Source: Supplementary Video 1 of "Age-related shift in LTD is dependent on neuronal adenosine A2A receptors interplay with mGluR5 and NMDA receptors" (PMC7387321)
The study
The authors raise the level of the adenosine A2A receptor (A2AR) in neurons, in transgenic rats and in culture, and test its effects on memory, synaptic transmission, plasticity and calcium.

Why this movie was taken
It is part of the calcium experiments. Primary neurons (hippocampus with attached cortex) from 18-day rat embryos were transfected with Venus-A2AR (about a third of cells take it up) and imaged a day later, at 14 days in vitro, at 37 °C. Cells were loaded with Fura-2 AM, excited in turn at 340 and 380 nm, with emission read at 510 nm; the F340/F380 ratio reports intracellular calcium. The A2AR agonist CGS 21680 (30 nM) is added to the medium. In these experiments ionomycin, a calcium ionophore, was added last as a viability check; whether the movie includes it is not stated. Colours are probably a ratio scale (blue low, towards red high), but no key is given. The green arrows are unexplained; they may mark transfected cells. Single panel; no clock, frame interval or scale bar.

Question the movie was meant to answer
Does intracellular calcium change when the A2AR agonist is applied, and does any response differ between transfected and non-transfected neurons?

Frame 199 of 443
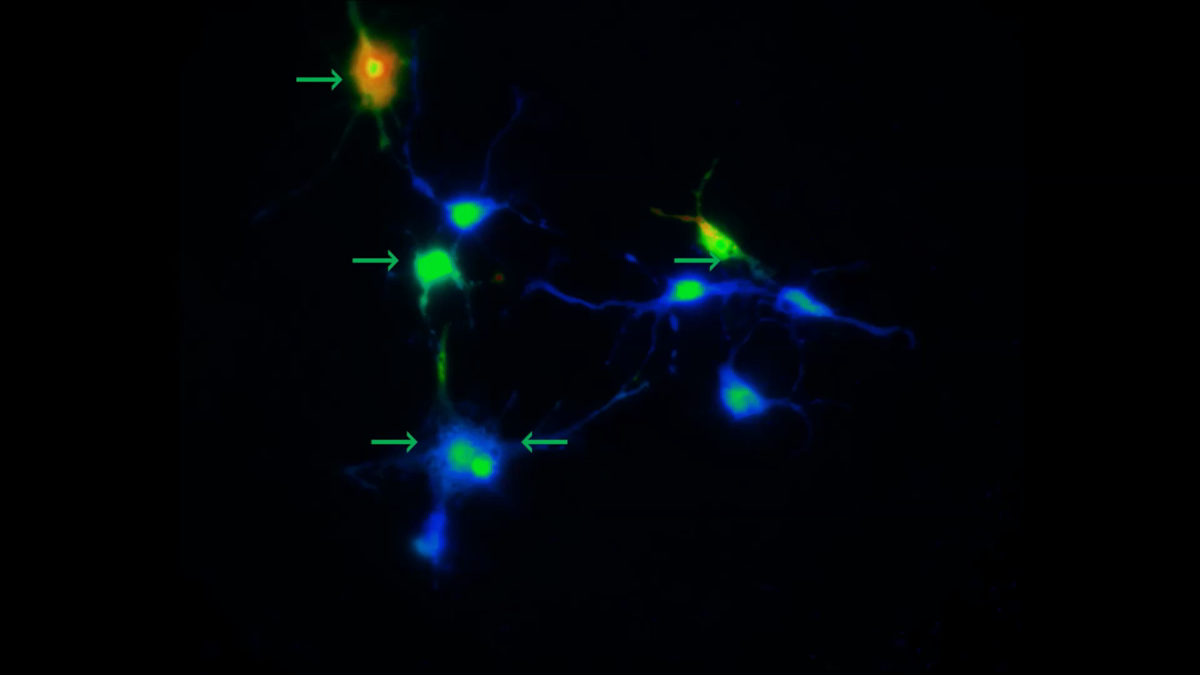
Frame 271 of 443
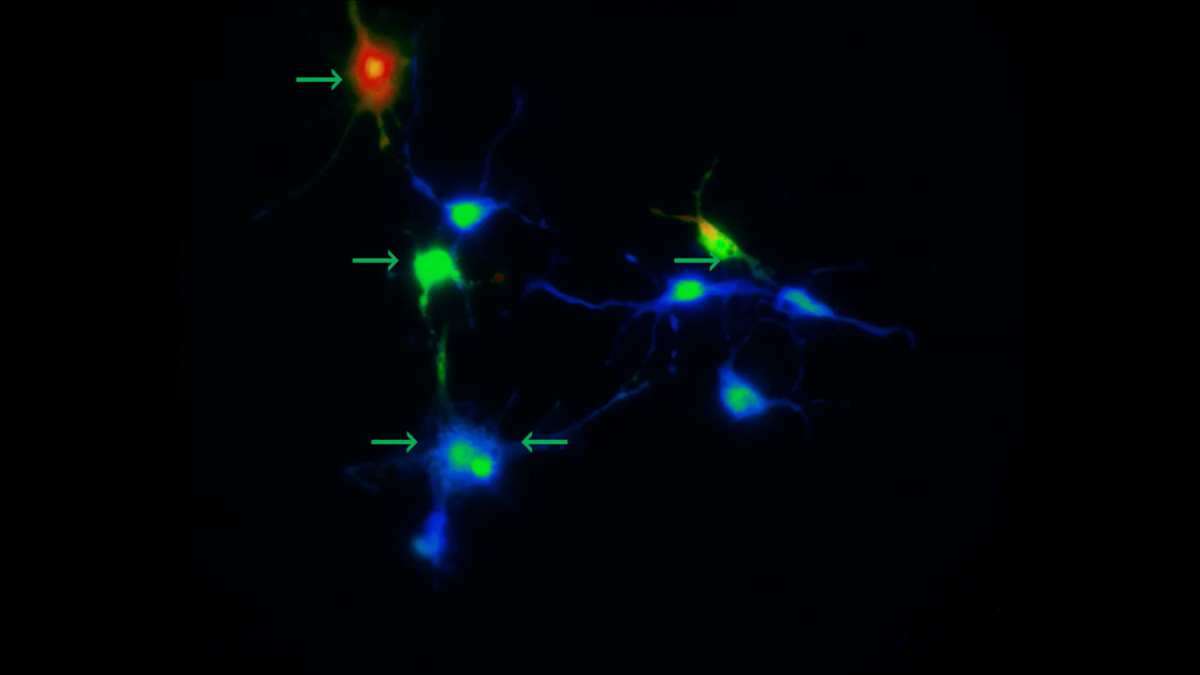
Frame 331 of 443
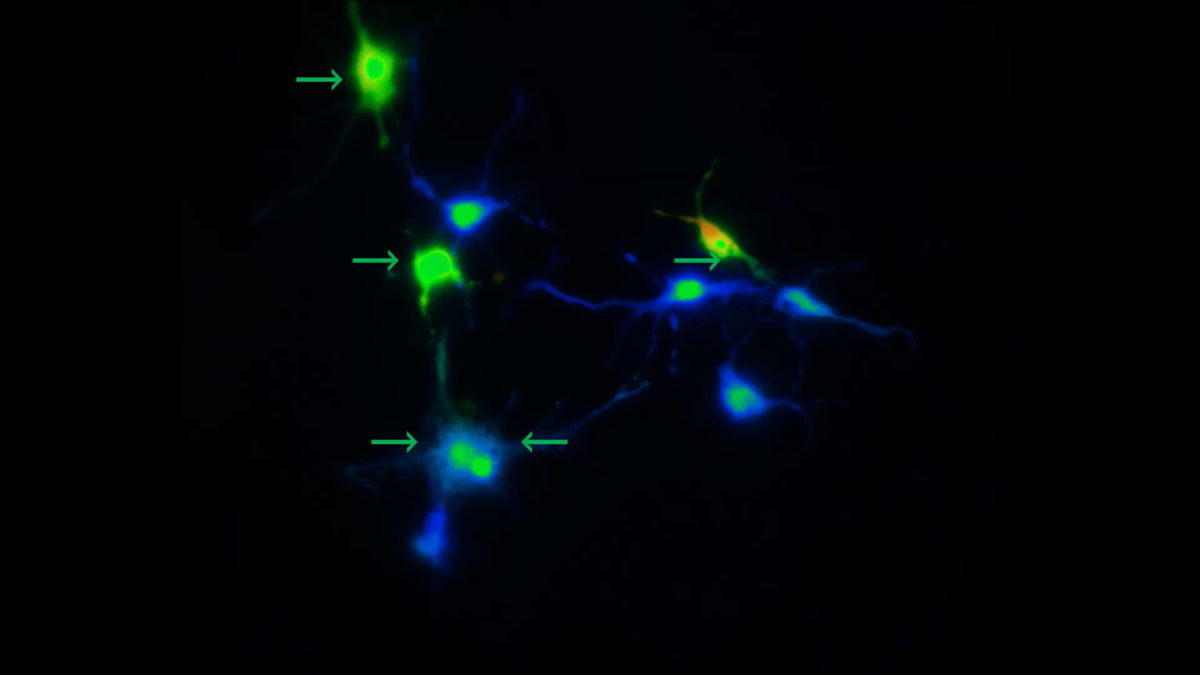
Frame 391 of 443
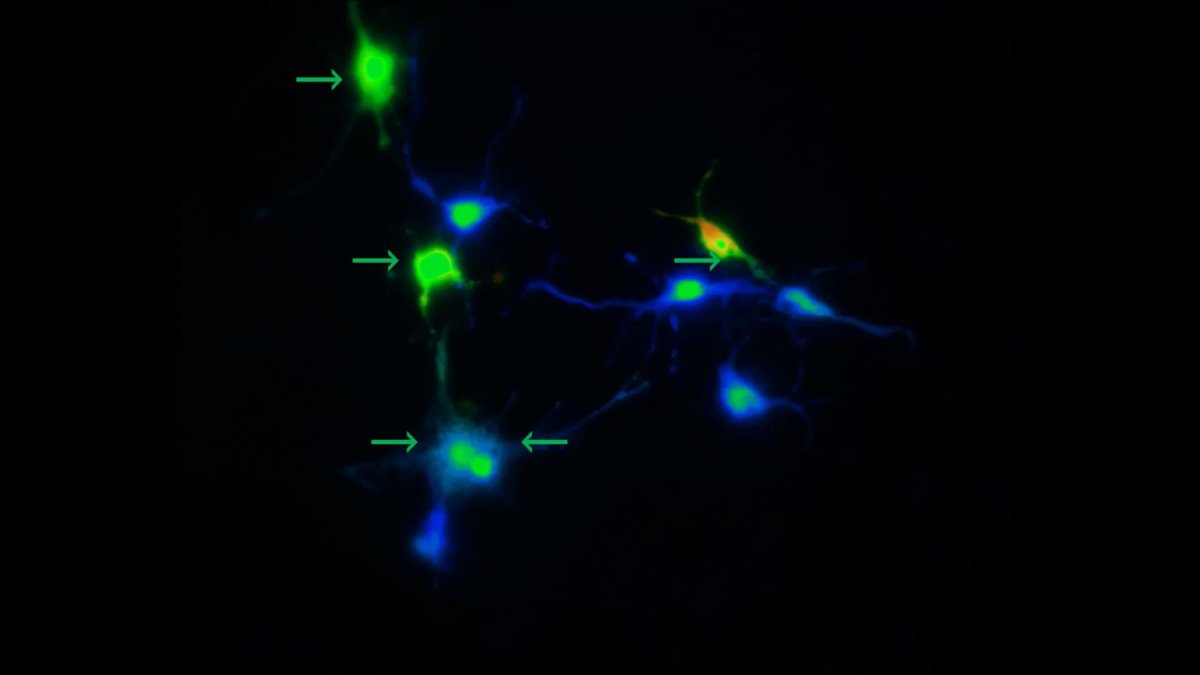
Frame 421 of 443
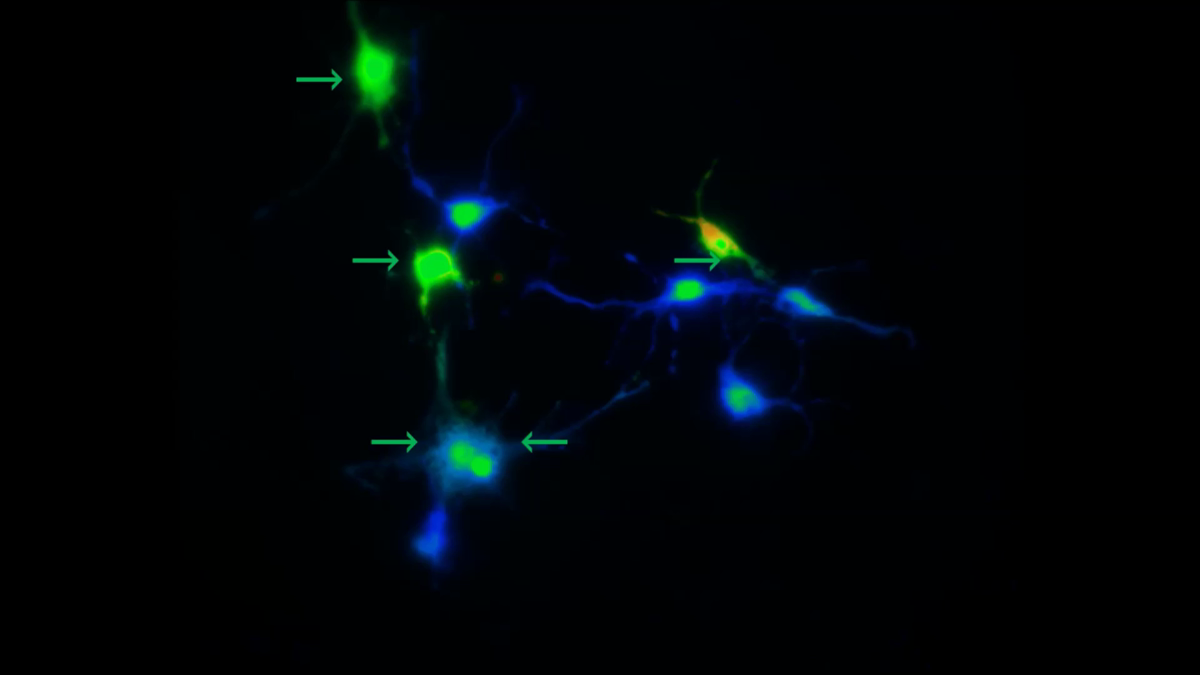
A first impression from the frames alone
Responding neurons change in opposite directions at the same image update. Seen: between frames 271 and 277 the uppermost neuron falls from near the top of the presumed scale to a middle-high reading, while the right-hand arrowed soma steps up, the central neuron gains a higher rim and the lower pair's periphery steps up. The new levels then persist with slow drift. Inference: a gain or background change cannot easily give opposite signs in bright cells, so either a gap hides divergent trajectories or one solution change had opposite effects. The most heavily loaded cell is the one that falls, which would fit calcium-dependent channel inactivation, receptor desensitization or stronger extrusion at high load. The source is not shown.

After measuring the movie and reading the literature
Probable recording gap mimics sudden opposite calcium changes
In one movie step, one of five marked neurons drops in calcium signal while the other four rise; the step is real on screen but most likely hides unshown time, which the movie alone cannot prove.

What cannot be tested comes first: the movie has no clock, raw channels or addition log, and there is no other movie. The cause of the step is therefore inferred.

What is seen is firm. At frame 277 the uppermost neuron, then the highest on the colour scale, drops by 80 degrees of hue, while the right neuron, the central rim and both parts of the lower pair rise by 40, 15 and 7 degrees: 1 of 5 arrowed regions falls, 4 of 5 rise. Each step is 2.5 to 6 times the largest other step in that region after frame 91. Of five unarrowed neurons, three do not change, one rises clearly and one falls marginally. A spindle below the central cell drops and dims. The background is constant, so a gain change cannot explain it; there is a shift of up to 0.3 pixel, more than at ordinary updates.

My reading is that time is missing. The movie breaks at 91 and 277. Later drift has the sign of the step in 4 of 5 arrowed regions and in the unarrowed riser, and ordinary drift makes equal changes within 4-19 updates in 4 of 5. The paper's CGS panel shows the bright arc on the central soma that is absent in 10 of 10 sampled frames before the step and present after it. Its ionomycin panel shows all three cells red. So the later block is agonist, not ionophore.

Several results go against me. The cell with the largest step never falls that much within a block, and the far-right, lower-right and spindle steps are not matched by drift either. The right cell's later drift is opposite to its step. Step and later drift do not correlate significantly over ten cells (rho 0.44, p = 0.20). Gap estimates range from 3 to 42 updates. I therefore lower the gap to about 0.7, with a medium disturbance at about 0.15.

The first reader's second idea, that the most loaded cell falls because it is loaded, fares worse. The second most loaded cell rises most, and load and step are unrelated (rho -0.10, n = 5). The mechanisms named are untested.

The source paper plots a mean rise and return in transfected cells but no single-cell courses and no cut in the passages read. What is left as unreported is that cells in this one field follow unequal courses, which is ordinary. The opposite directions are real as display values; their simultaneity is probably made by the recording. Raw time-stamped images would decide.

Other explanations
1) Medium disturbance or solution change at that moment (mixing, wash, second addition), with or without a pause: about 0.15. For: small shift above ordinary updates, spindle drop, large top fall. Against: Methods give only ionomycin after CGS, and ionomycin turns all three cells in Fig. 4g red, unlike the block after 277.
2) Focus or stage shift as main cause: about 0.05. For: spindle dims, up to 0.3 px shift, up to 6% sharpness change. Against: opposite signs in large somata.
3) Gain, exposure, background or display scale: about 0.03. Against: opposite signs, unchanged background, 3 of 5 unarrowed cells unchanged.
4) True synchronous event without a gap: about 0.07. Not excluded; settled within one update of unknown length.
Load-dependent inactivation, desensitisation or extrusion (first reader): mechanism untested, and load ordering is not supported. The most loaded cell falls (1 of 1), but the second most loaded rises most; Spearman load against step -0.10, p = 0.87, n = 5.

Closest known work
Nearest: PMC7387321, the source (opened, passages and Fig. 4): same cells; mean rise and fall after CGS known. Left as unreported: the step and the unequal single-cell courses. PMC3439355 (opened, passages): Fura-2 single-cell imaging in rat hippocampal neurons; A2A antagonist limits the IL-1beta-enhanced glutamate calcium rise and helps recovery; different stimulus. PMC7290564 (opened, passages): A2A-NMDA complexes; A2A agonist alone did not raise calcium in HEK cells; no single-neuron courses. PMC9313431, PMC6769071 (search openings only): delayed calcium deregulation in cortical neurons under glutamate; leads only.

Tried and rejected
Keyframe as cause: keyframes at 271 and 301, not 277. Whole-soma hue: mixed pinned cores with rims. Gap length: estimates of 3-42 updates, none claimed. Drift as a sufficient source of the steps: matches 4 of 5 arrowed regions, fails for top, far-right, lower-right and spindle. Load against step: no relation. Ionomycin as the event: contradicted by Fig. 4g. Hue to ratio by the Fig. 4b bar: not done, as the movie's scale is not stated. Pixel match to Fig. 4g: not possible, figure files are not in the sandbox; compared by eye.

